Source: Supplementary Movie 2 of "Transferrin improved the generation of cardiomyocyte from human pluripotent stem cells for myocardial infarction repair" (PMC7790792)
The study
The authors differentiate human pluripotent stem cells into cardiomyocytes as a monolayer, using a chemically defined medium (RPMI 1640, recombinant human albumin, ascorbic acid and human transferrin) with CHIR99021 and then IWP2 to modulate Wnt signalling. They characterise the cells in culture and test them in a rat model of myocardial infarction.

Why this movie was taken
It is part of the functional description of the cultured cardiomyocytes, probably around differentiation day 21. Live cells were loaded with 10 µM Fluo-4 AM for 10 min at 37 °C; this dye (green) is brighter when intracellular calcium rises. Time-lapse fluorescence images were recorded on an Opera Phenix system. There is a single panel, with no printed clock or scale bar. The cell line, frame interval and scale are not stated for this movie. Many of the file's frames are duplicates (591 frames, about 129 distinct).

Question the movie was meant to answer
Does the calcium signal in these cells change over time, and if so, where in the field and with what timing?

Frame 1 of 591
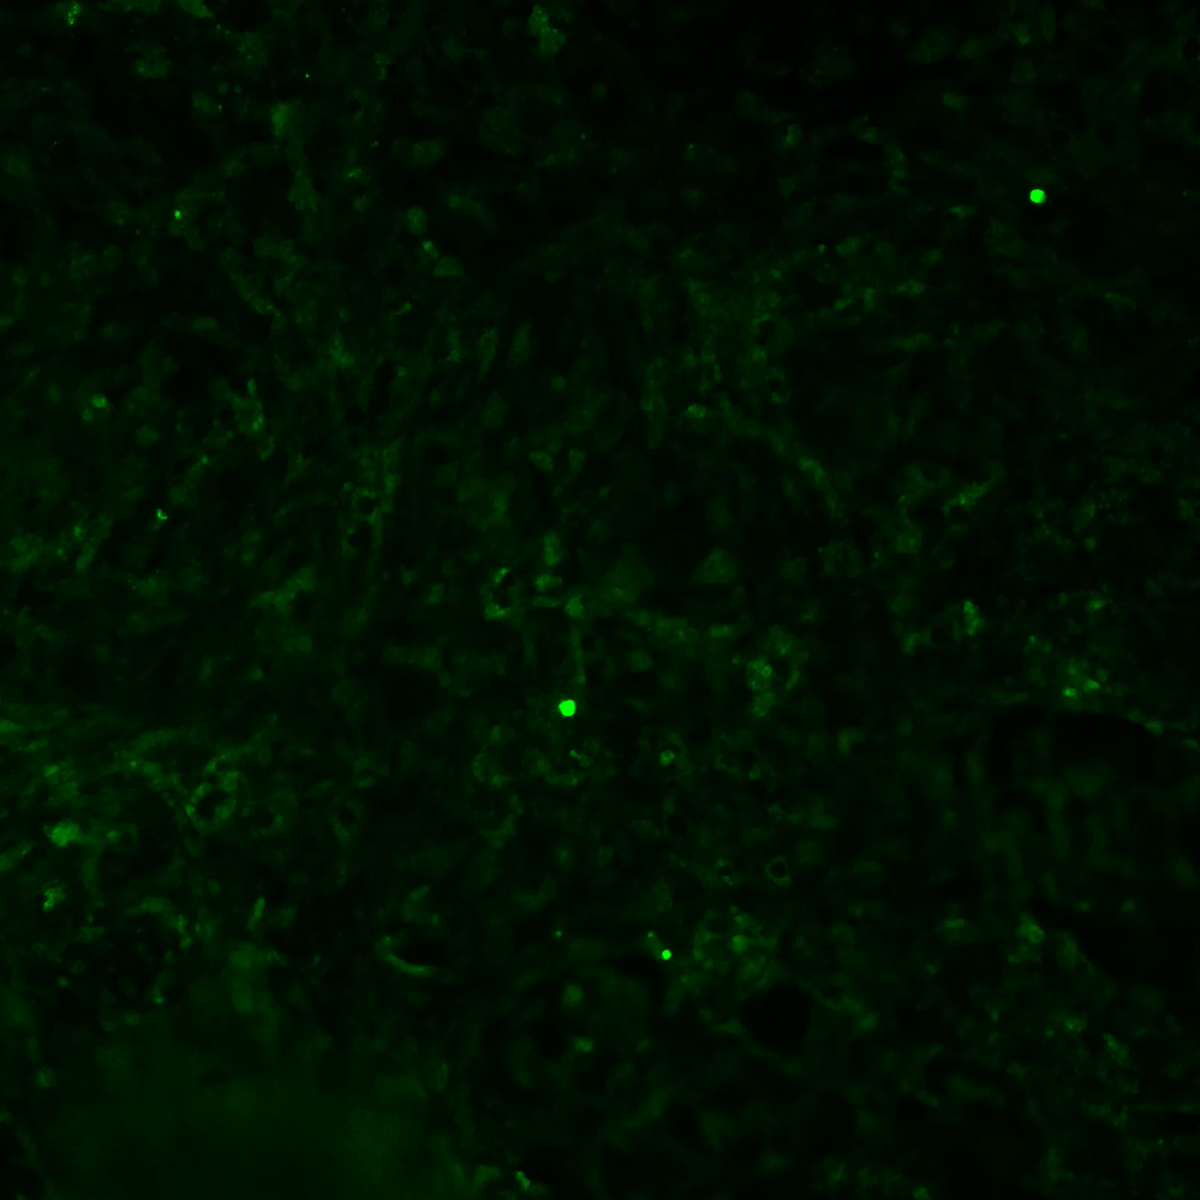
The system is a dense sheet of cardiomyocytes derived from human pluripotent stem cells, loaded with Fluo-4 to report cytosolic calcium. In cardiomyocytes generally, an action potential opens L-type channels, and the entering calcium triggers a larger release from the sarcoplasmic reticulum through ryanodine receptors. Calcium then activates the myofilaments until SERCA and the sodium-calcium exchanger clear it. Gap junctions pass the depolarisation from cell to cell, so a coupled sheet with pacemaking cells should brighten together or as a fast wave. The movie tests whether these cells cycle calcium on their own, and whether they do so in concert.

Here much of the sheet may already hold raised calcium: although dim, Fluo-4 outlines most cells across the field, including faint ones between the brighter clusters, and no region stands out as a wavefront. One frame cannot say whether this is a transient or a resting level. The patchily brighter cells, such as the cluster toward the left edge, may hold more calcium, but uneven dye loading or sheet thickness would look the same. The few intensely bright, compact round bodies are probably dying, calcium-overloaded cells or dye-rich debris rather than beating myocytes. The hazy glow near the lower left edge is probably thicker, out-of-focus tissue.

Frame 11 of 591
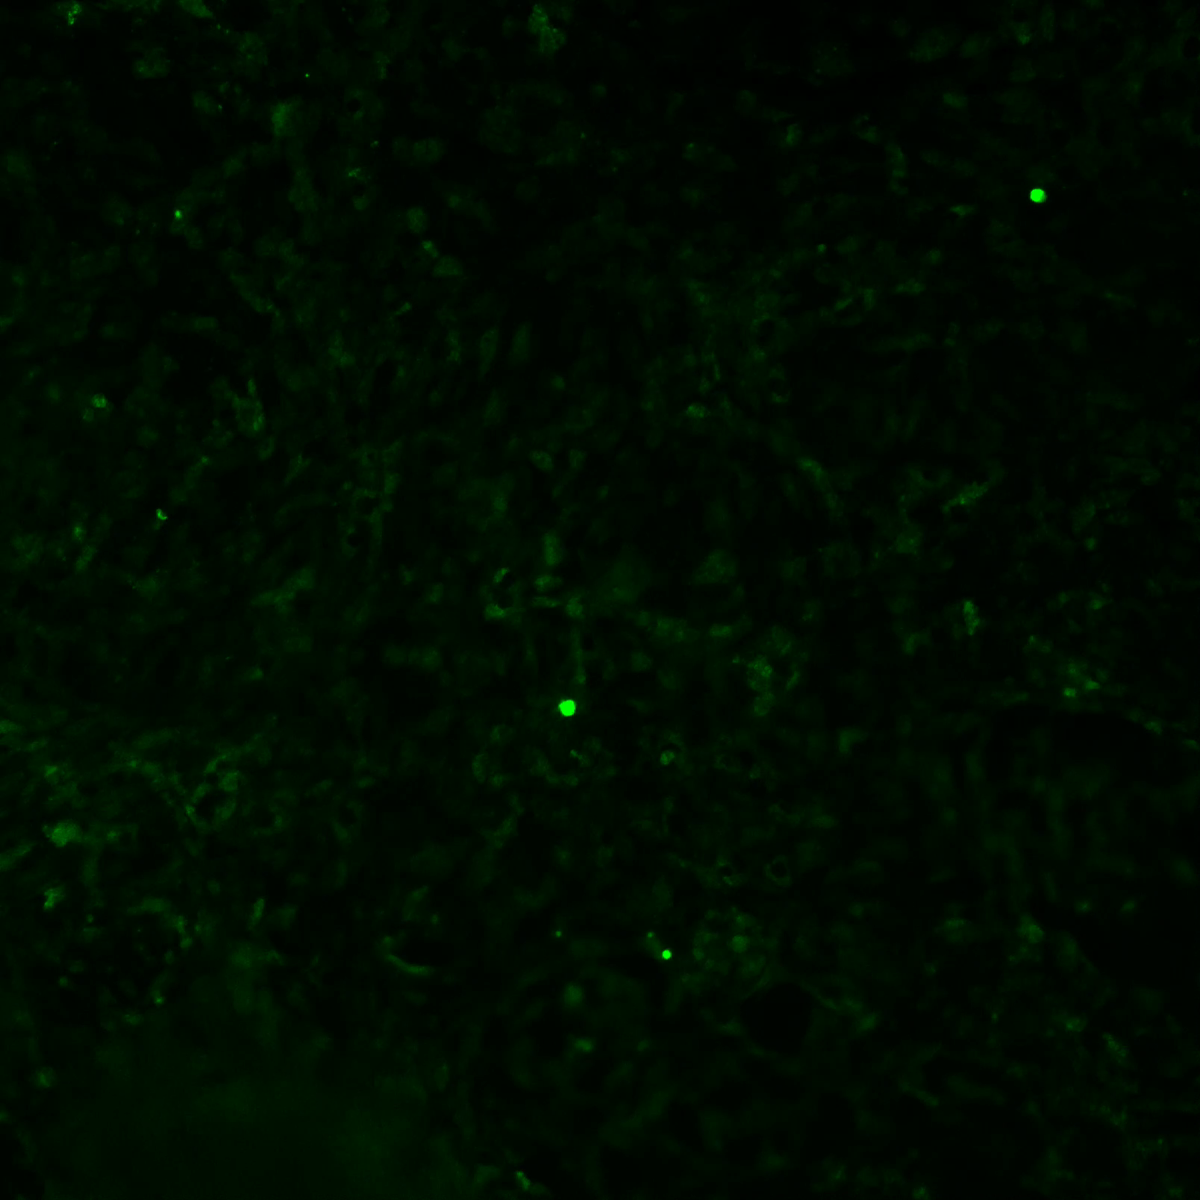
The sheet is clearing calcium from its cytosol. Fluo-4 holds steady through most of the interval, then drops by about a quarter at the end in cells across the field, including the brighter cluster near the left edge and the hazy area below it. Calcium was therefore raised in the first frame, probably during a transient.

In cardiomyocytes generally, SERCA returns calcium to the sarcoplasmic reticulum while the sodium-calcium exchanger expels the rest, so electrically coupled cells would be expected to dim together. Every region loses a similar fraction (22 to 29%) and no front crosses the sheet, but the fall is a single step between two distinct images, too coarse to show order among cells or whether clearance is complete. The compact round bodies stay bright, as expected of dead cells or debris, but their cores are saturated, so they cannot rule out a dip in illumination. A recovery would be needed to establish cycling.

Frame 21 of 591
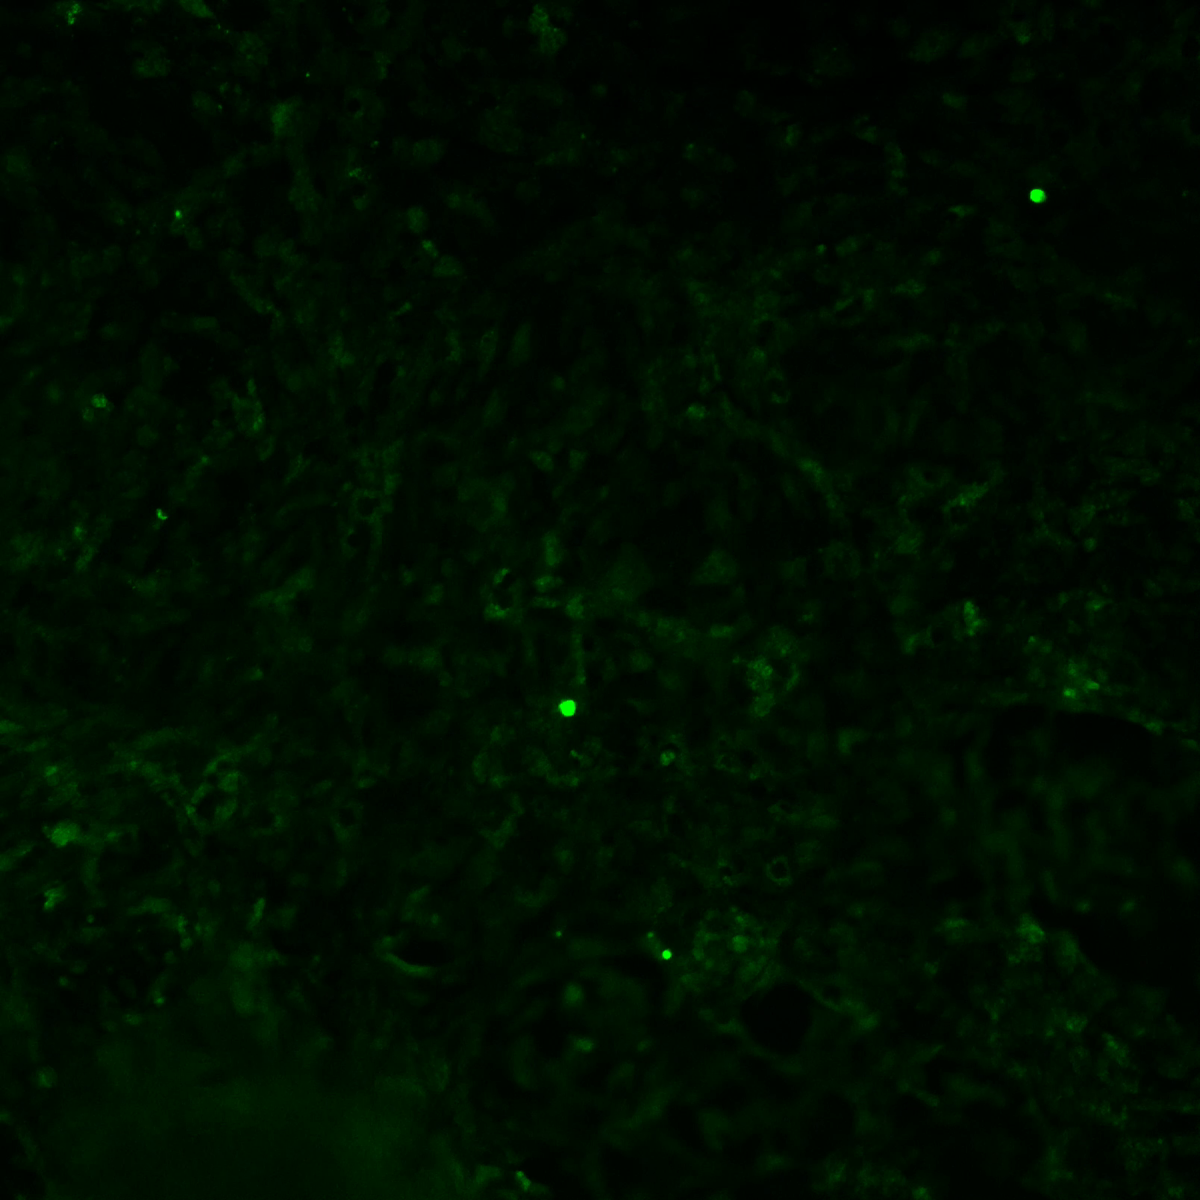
A calcium rise is starting in one part of the sheet. After a flat stretch, Fluo-4 brightens by 34 to 42% at the end of the interval in cells around the dark gaps. The rise shrinks with distance: about 24% in the hazy tissue at the lower left, 12 to 15% in the left-edge cluster and centre, 8% in the upper left, and none in the upper-right corner. Such a graded, regional rise cannot be explained by a change in illumination, which makes active calcium handling much more likely.

The speed fits triggered release: ryanodine receptors empty the sarcoplasmic reticulum faster than SERCA can refill it, so cells can brighten between two distinct images. Here the new release follows the fall by a single image, so it may have begun before the cytosol was fully cleared. The many cells involved suggest shared excitation through gap junctions, possibly a wave caught early, with its pacemaking source here or outside the field. Whether distant cells follow will test this; a local event would stay confined.

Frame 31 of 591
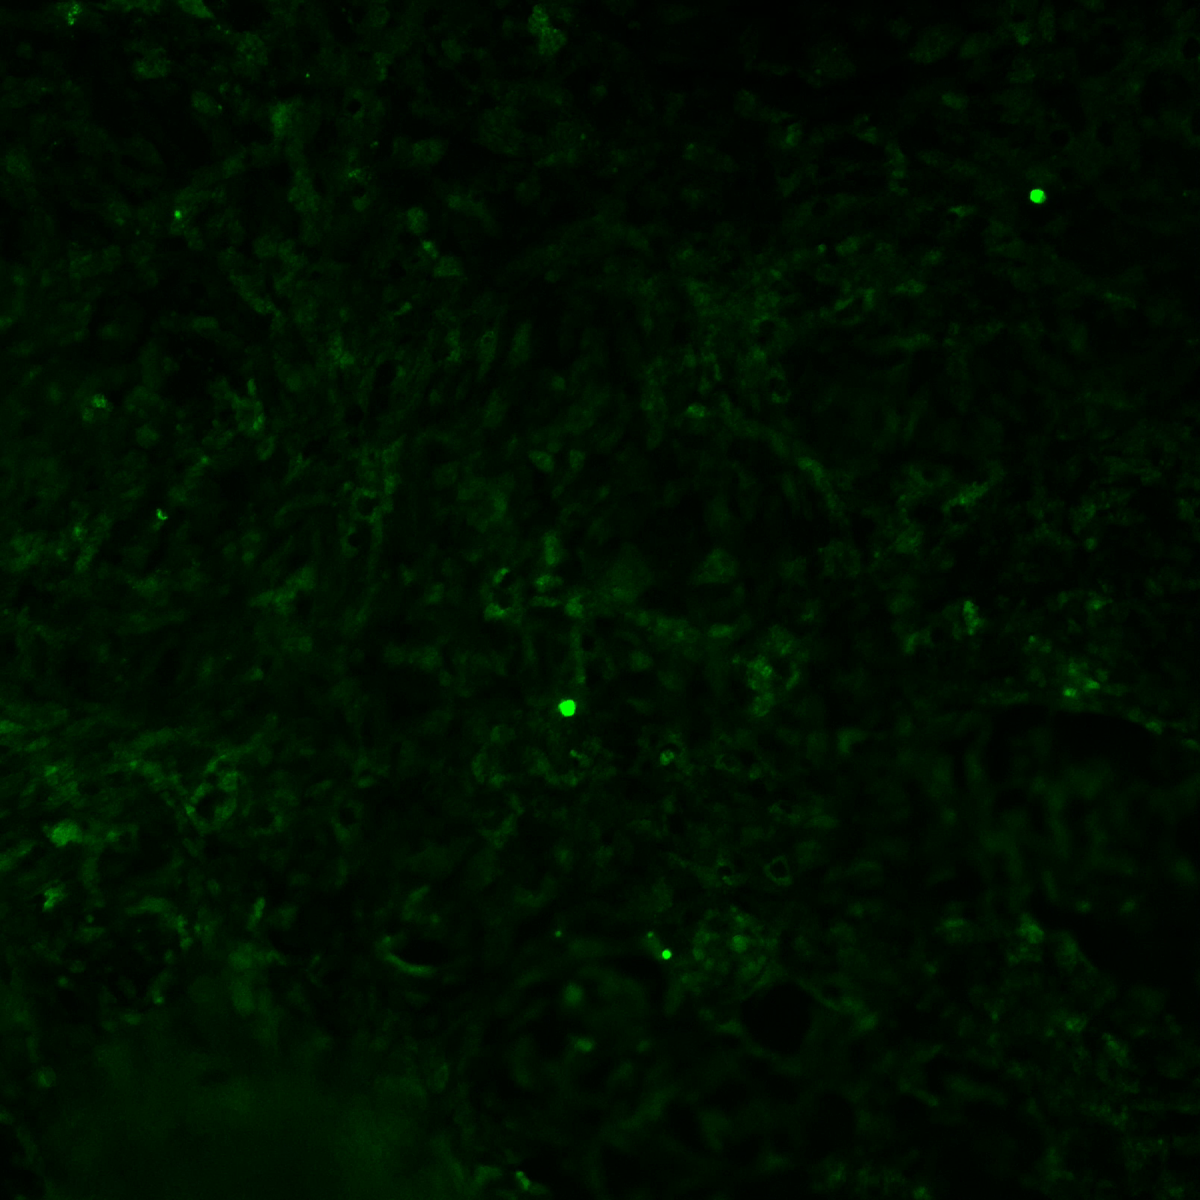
Calcium is now rising in the parts of the sheet that lagged before, so the previous rise was not confined to the cells around the gaps. Fluo-4 is flat for most of the interval, then increases at its end, most in the upper-right corner (29%) and upper left (22%) and less in the left-edge cluster (13%) and centre (9%), while the gap-side cells hold or begin to fade by a few per cent. Many dim cells between the brighter ones become visible together, which fits sarcoplasmic reticulum release triggered by a shared depolarisation rather than isolated sparks in single cells.

The gain is largest where the earlier rise was smallest, as expected if excitation reaches the upper part of the sheet last. This would suit slow or delayed conduction through gap junctions, but two pacemaking regions beating out of step could look similar. The upper-right corner lies no farther from the early cells than the upper left does, so conduction may be slower on that path. No moving front is resolved, and the unknown frame interval prevents a speed estimate. A decline in the same cells would support a true transient.

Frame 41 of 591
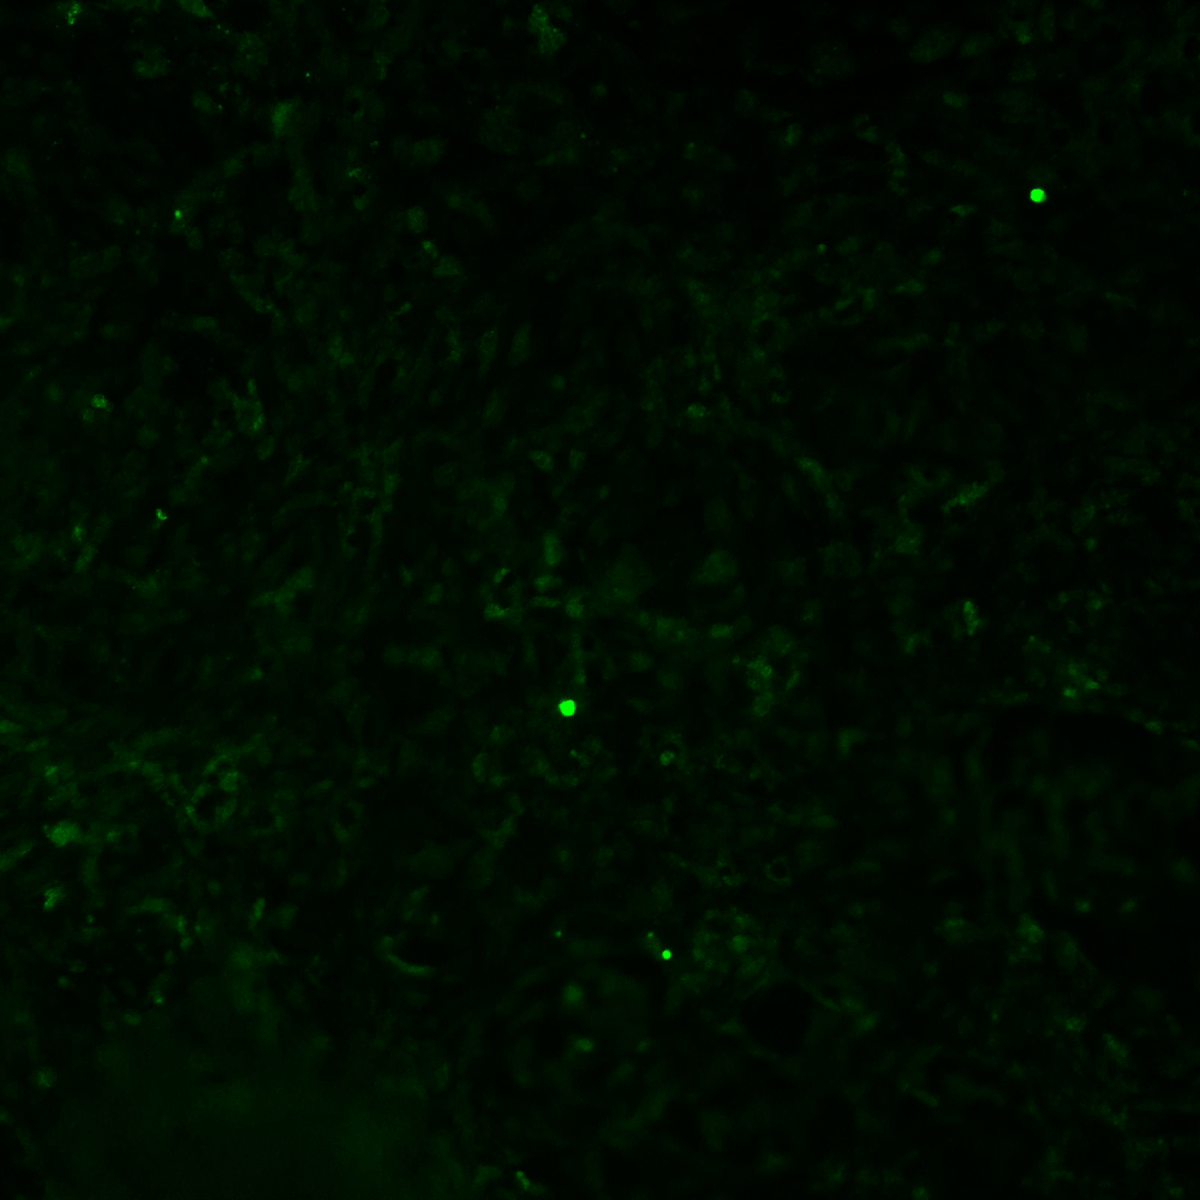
Calcium is falling again across the whole sheet. Fluo-4 holds steady for most of the interval, then drops by about a quarter at its end in the left-edge cluster, the centre, the upper corners and the cells around the gaps, and many faint cells between the brighter clusters sink into the background. The cells that had just brightened have therefore dimmed again, the decline expected of a transient as SERCA and the sodium-calcium exchanger clear the cytosol.

Every region loses a similar fraction (23 to 30%) in this step, although the rises were staggered. The gap-side cells had already begun to fade in the previous image, so they remain slightly ahead, and the even fall does not count against a travelling excitation: once the last cells have been reached, all regions are clearing at once. A uniform step alone could be dimmer illumination, but the opposite regional changes just before it make that unlikely as the main cause. Repeated cycles would be stronger evidence of spontaneous beating.

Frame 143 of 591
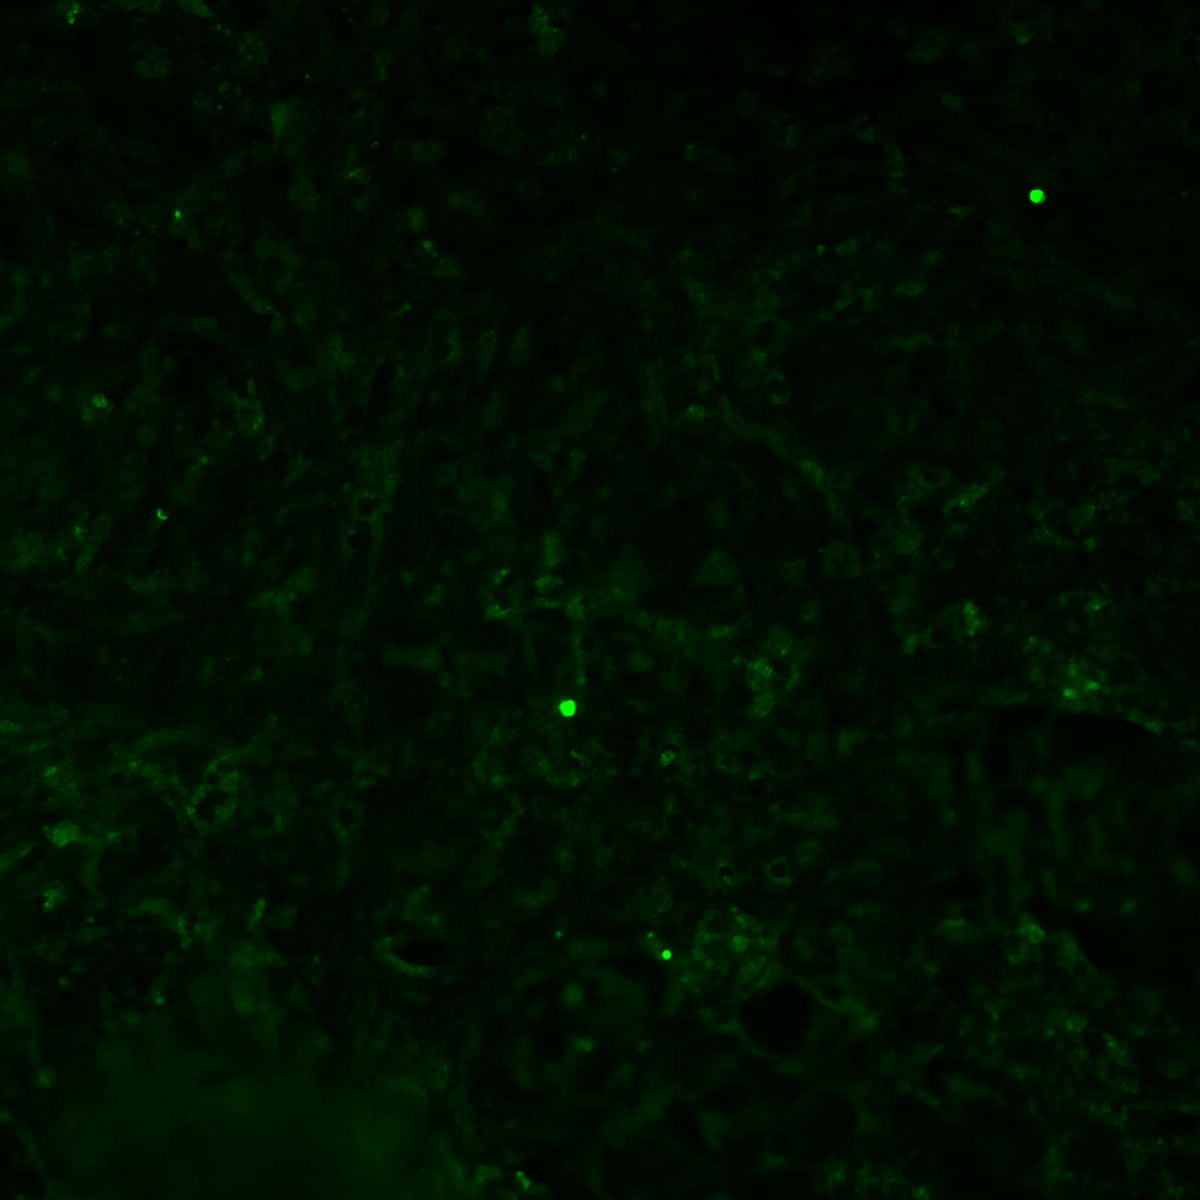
The sheet is cycling calcium repeatedly, and the gap side leads each time. The earlier transient first clears to a floor dimmer than frame 41. Two complete transients and the start of a third then follow, roughly 40 frames apart. In each, Fluo-4 jumps first in the cells bordering the dark gaps, and the upper left and upper right reach their maximum one image later, as the gap side levels off or fades. The third rise has just begun: the gap-side cells have about doubled from their floor, while the upper-right corner has gained about half.

This recurring order weakens the case for two independently drifting pacemakers and rules out an illumination change as the main cause. It favours excitation that starts at or beyond the gap side and spreads through gap junctions, although no front is resolved. On the gap side the rise is mostly one image long and the decline takes two or three, which fits ryanodine-receptor release followed by slower SERCA and exchanger clearance. The gap-side peaks are as high in the third transient as in the first, so the stores are probably refilling between beats. Rate and conduction speed remain unknown without the frame interval and scale.

